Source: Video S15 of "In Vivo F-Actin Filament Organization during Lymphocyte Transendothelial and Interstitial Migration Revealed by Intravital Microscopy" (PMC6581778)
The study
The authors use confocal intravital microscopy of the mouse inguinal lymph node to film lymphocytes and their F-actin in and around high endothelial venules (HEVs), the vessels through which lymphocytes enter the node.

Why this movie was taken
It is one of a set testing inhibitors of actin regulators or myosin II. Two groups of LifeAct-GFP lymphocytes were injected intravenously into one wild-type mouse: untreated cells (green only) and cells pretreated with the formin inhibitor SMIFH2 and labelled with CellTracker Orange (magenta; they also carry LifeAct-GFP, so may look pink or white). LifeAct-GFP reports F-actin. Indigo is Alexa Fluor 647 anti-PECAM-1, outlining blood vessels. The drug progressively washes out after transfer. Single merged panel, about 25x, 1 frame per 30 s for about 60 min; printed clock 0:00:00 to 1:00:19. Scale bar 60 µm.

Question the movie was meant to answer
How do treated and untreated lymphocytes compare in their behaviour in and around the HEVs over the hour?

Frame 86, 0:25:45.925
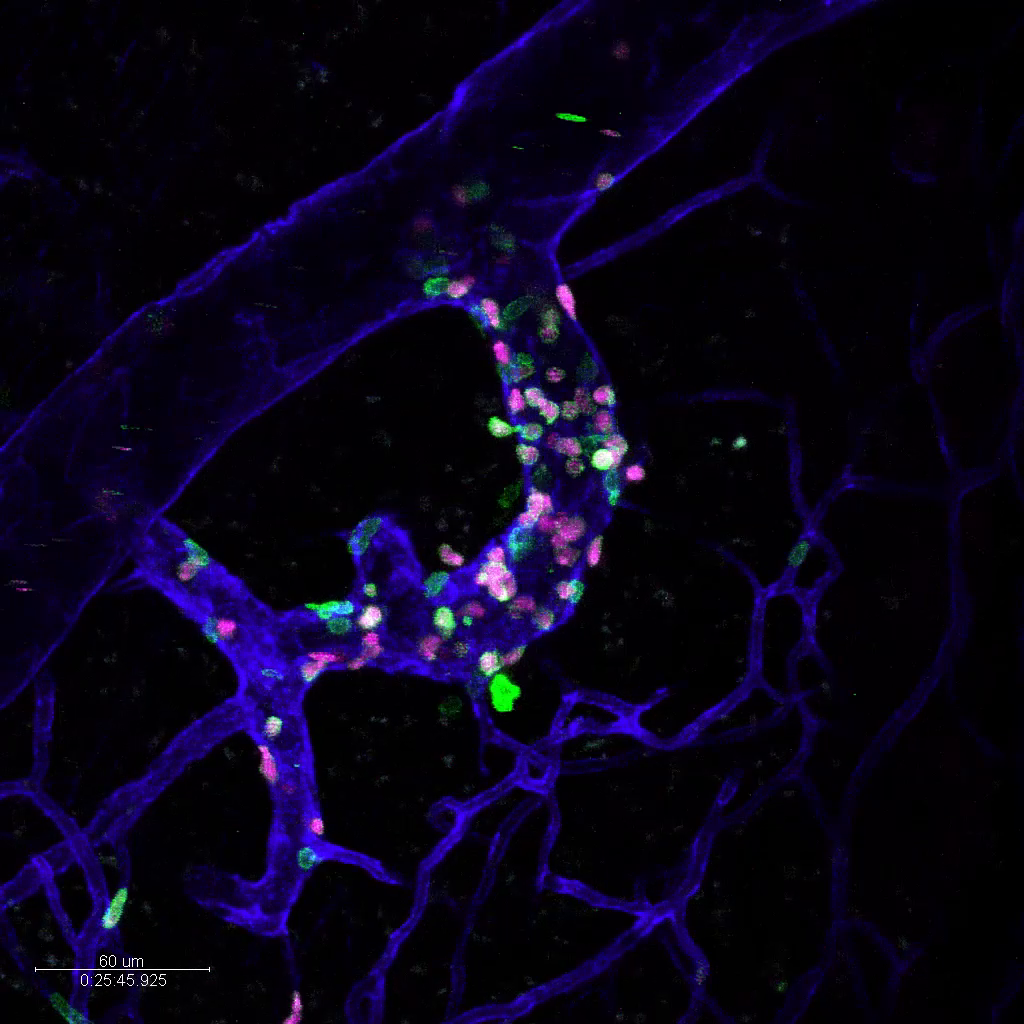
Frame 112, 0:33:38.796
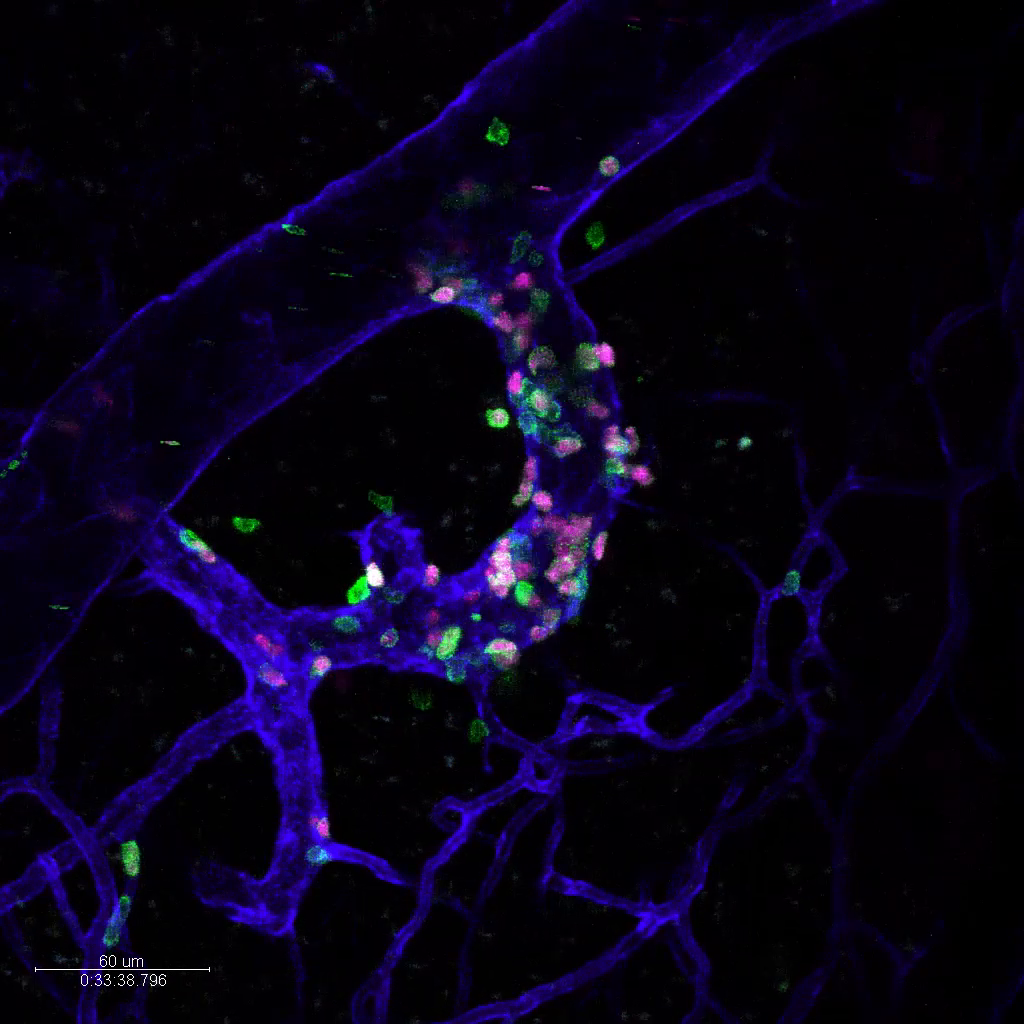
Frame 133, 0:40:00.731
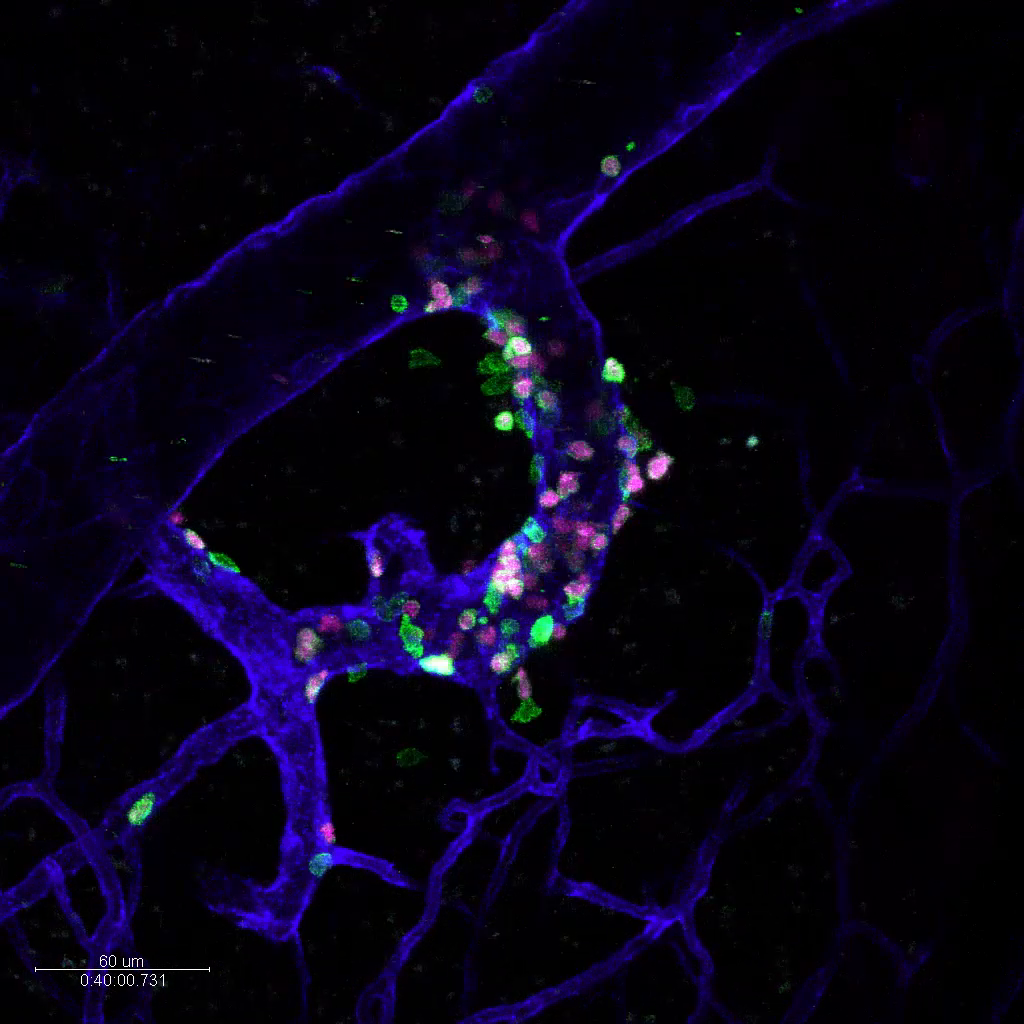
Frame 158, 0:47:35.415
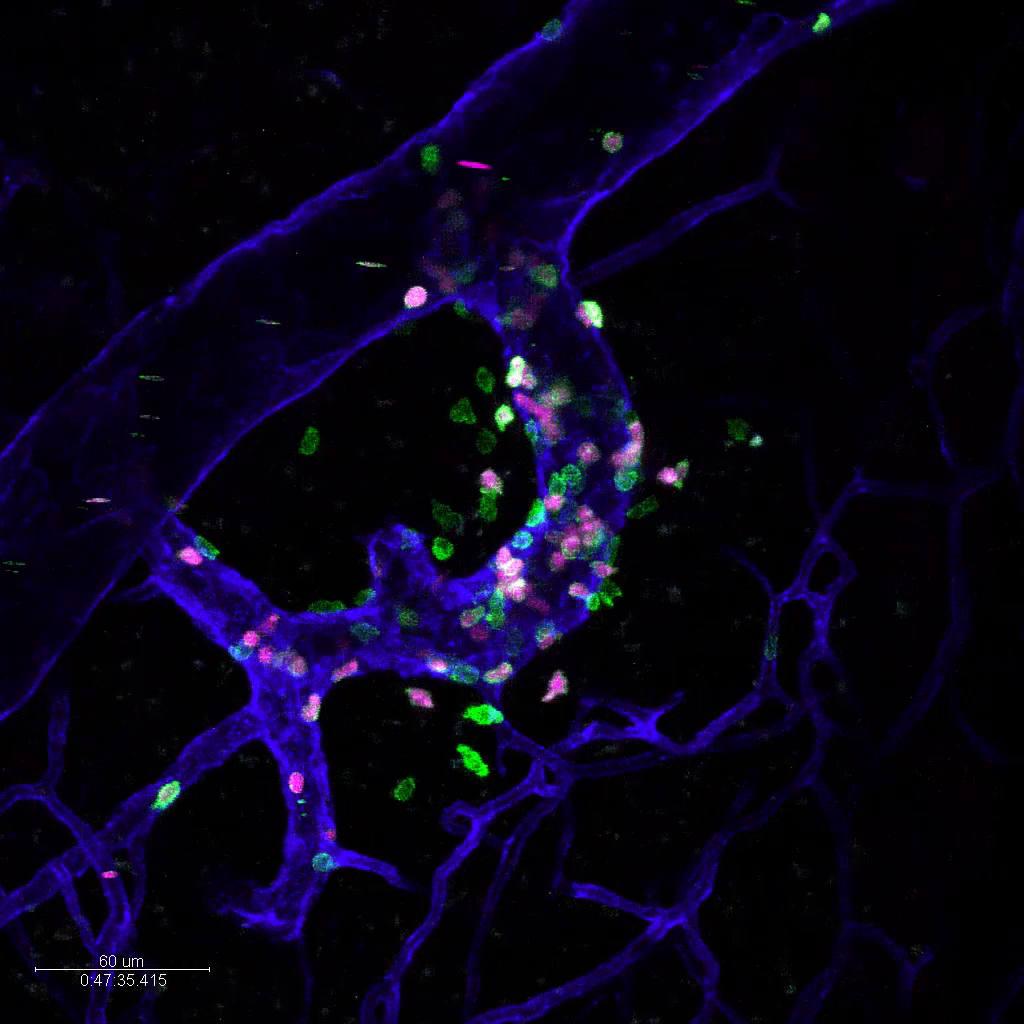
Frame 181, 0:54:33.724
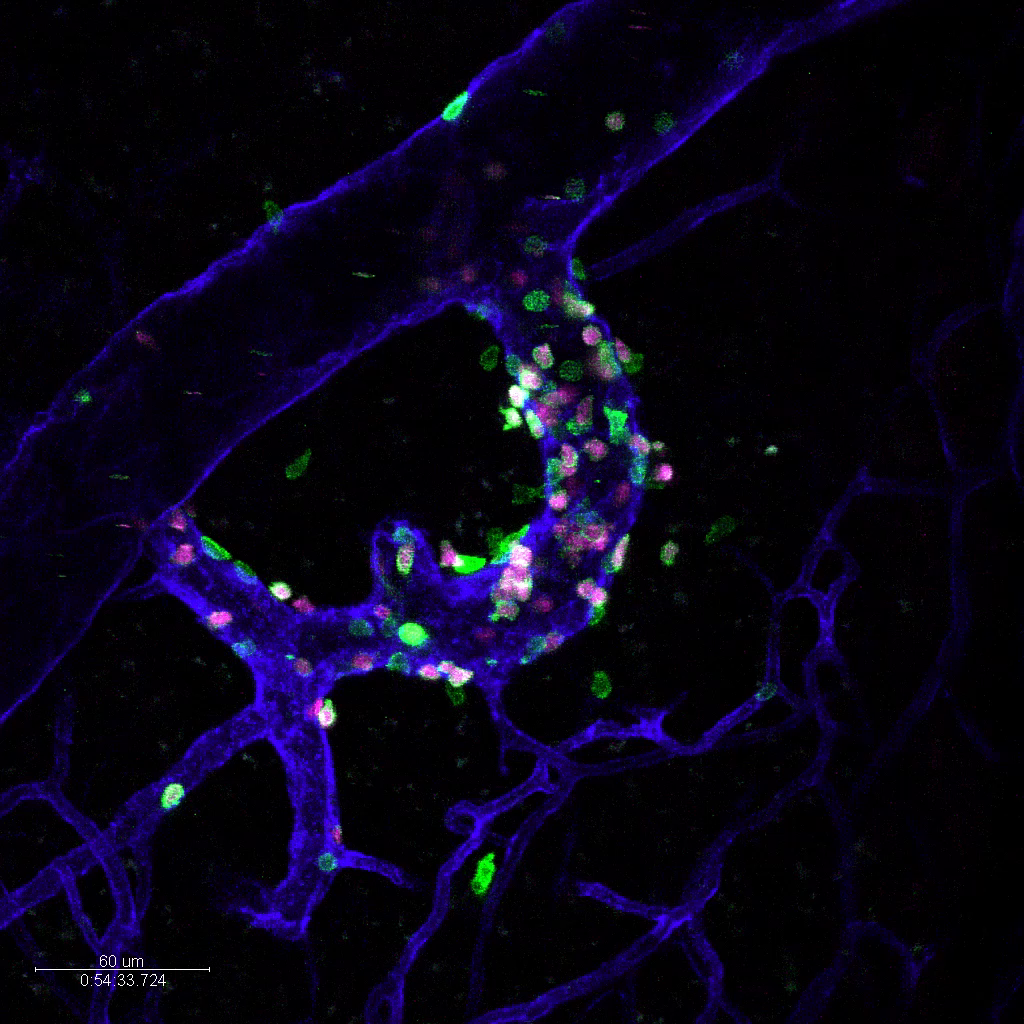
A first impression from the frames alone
Treated lymphocytes leave or move away from the wall in contact with an untreated partner. Frames: several treated cells outside the wall touch an untreated cell. A treated and a faint untreated cell leave the lower wall side by side (97, 103, 109). A LifeAct-bright untreated cell comes out with a treated one at its side (143, 154). A treated and a bright untreated cell touch near the side loop and shift together by roughly 15 µm before only the untreated cell is seen (177, 181, 188, then 194). At the branch corner a treated cell also trails an untreated one (46 to 57). Inference: an untreated cell may open the endothelial gap or stromal path that a formin-impaired follower then uses, so mixing both groups in one vessel could partly rescue the drug phenotype. Crowding and overlap in projection are the main alternatives. The notes describe a shared exit site but not pairing.

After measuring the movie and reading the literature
Treated–untreated pairs outside venule: probably chance encounters
Drug-treated lymphocytes do touch untreated ones outside the vessel, but not measurably more often than with shuffled labels, 12 of 15 tracked treated exits had no untreated cell close by in the tissue, and only one of the four cited cases shows an untreated cell leaving first.

The two experiments that would decide this, treated cells transferred alone and pairing measured in depth, cannot be run from projected movies. What follows tests only whether mixed contacts exceed chance in the image plane.

The proposal was that lymphocytes weakened by a formin inhibitor leave the venule with an untreated partner that opens the way. Followed frame by frame, the four cited cases differ. At the lower left wall the treated cell emerges at frames 96-97 and then meets untreated cells already wandering in the tissue. In the lower wall an untreated, a treated and a second untreated cell come out in turn near one place at frames 140-151, then part. By the side loop the two shift about 15 µm together over about four minutes, with the treated cell in front. At the branch corner the contact is in the wall and is not an exit. So 1 of 4 cited cases is untreated-first. A further, uncited exit at frames 138-144 also fits.

In 24 treated and 46 untreated tracks, treated cells had an untreated neighbour within 12 µm in 14.5% of points against 12.0% with shuffled labels (p=0.19). Removing one near-stationary wall position gave 9.7% against 9.2% (p=0.41). None of the three sister movies exceeds shuffled labels, but one has only 4 treated tracks and leans the other way. Of 15 treated exit tracks, 12 had no untreated cell close by outside the vessel in the previous two minutes.

Some results point towards coupling. At 15 µm the real-time value exceeds every time-shifted one. At 10 µm, 9 treated tracks had a contact against 5.9 expected (p=0.053). At the first frame, 3 of 15 treated exits had an untreated neighbour against 2 of 26 untreated exits. Bursts of exits of either type would also produce the first.

Shared exit places are known. The source paper describes pockets holding several cells, and later intravital work shows lymphocytes crossing HEVs in sequence at the same sites. An earlier neutrophil wave helping a later one is also reported. The source's Figures 6, 7, S6 and S7 contain no pairing analysis.

Seen: contacts, one cited and one uncited untreated-first exit, and no excess over shuffled labels. Inferred: crowding at preferred exit places plus encounters of motile cells. Rescue by a partner is untested and unsupported here, though a modest effect could be missed.

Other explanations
(a) An untreated cell opens a gap or path that rescues a formin-impaired follower: about 5%. For: untreated first at frames 140-147 and 138-144. Against: treated in front in case 3, meeting only after exit in case 1, 12 of 15 exits without a nearby untreated cell outside, no excess over shuffled labels. No treated-alone comparison. (b) Type-blind facilitation or bursts, any exit easing the next nearby: about 10%. For: the time-shift excess at 15 µm and the sequence untreated-treated-untreated (frames 140-151). A fixed hot spot gives the same sequence. (c) Brief adhesion between two migrating cells: about 5% overall, plausible for case 3 only (about 4 min); depth unknown. (d) Projection overlap, included in the best explanation; not separable without the z-stack.

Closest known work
Nearest: PMC9715433 (opened, passages): intravital HEV imaging; T or B cells cross endothelium and FRC sheath in sequence at the same site (about 2.5 cells per hot spot in 3 h), and T and B cells share trans-FRC hot spots above prediction. Same: different cells leaving at one place. Differs: no drug-treated cells, no rescue. PMC10407253 (opened, passages): a first neutrophil wave raises endothelial filopodia and helps a second wave adhere and cross. Differs: neutrophils, cultured TNF-treated endothelium. PMC11486666 (opened, passages): formin-deficient and WT T cells co-transferred; no pairing in passages read. PMC8437435, PMC6456621, PMC9827561: abstract openings only, endothelial exit hot spots. Left as new: only an untested suggestion that co-transferred untreated cells could help treated ones.

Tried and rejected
Side-by-side exit at 97-109: rejected. Exit at 46-57: rejected. Untreated leader at 177-188: rejected. Excess over shuffled labels: not found in 4 of 4 movies, one of them with only 4 treated tracks. Stationary wall position removed as a check: excess shrinks at 10 and 12 µm and vanishes at 15 µm. Looser detection caught cells in the wall and in a mask hole; stricter rules were used. A first run on two movies timed out and was repeated with faster code and no drift registration. Cases 1 and 3 fall outside the 15-track exit list by its distance cut-offs. At frames 130-136 a treated cell meets an untreated one after exit by eye but no contact was counted, so the measurement misses some. Tracks fragment and were not all checked by eye; a modest effect could be missed.

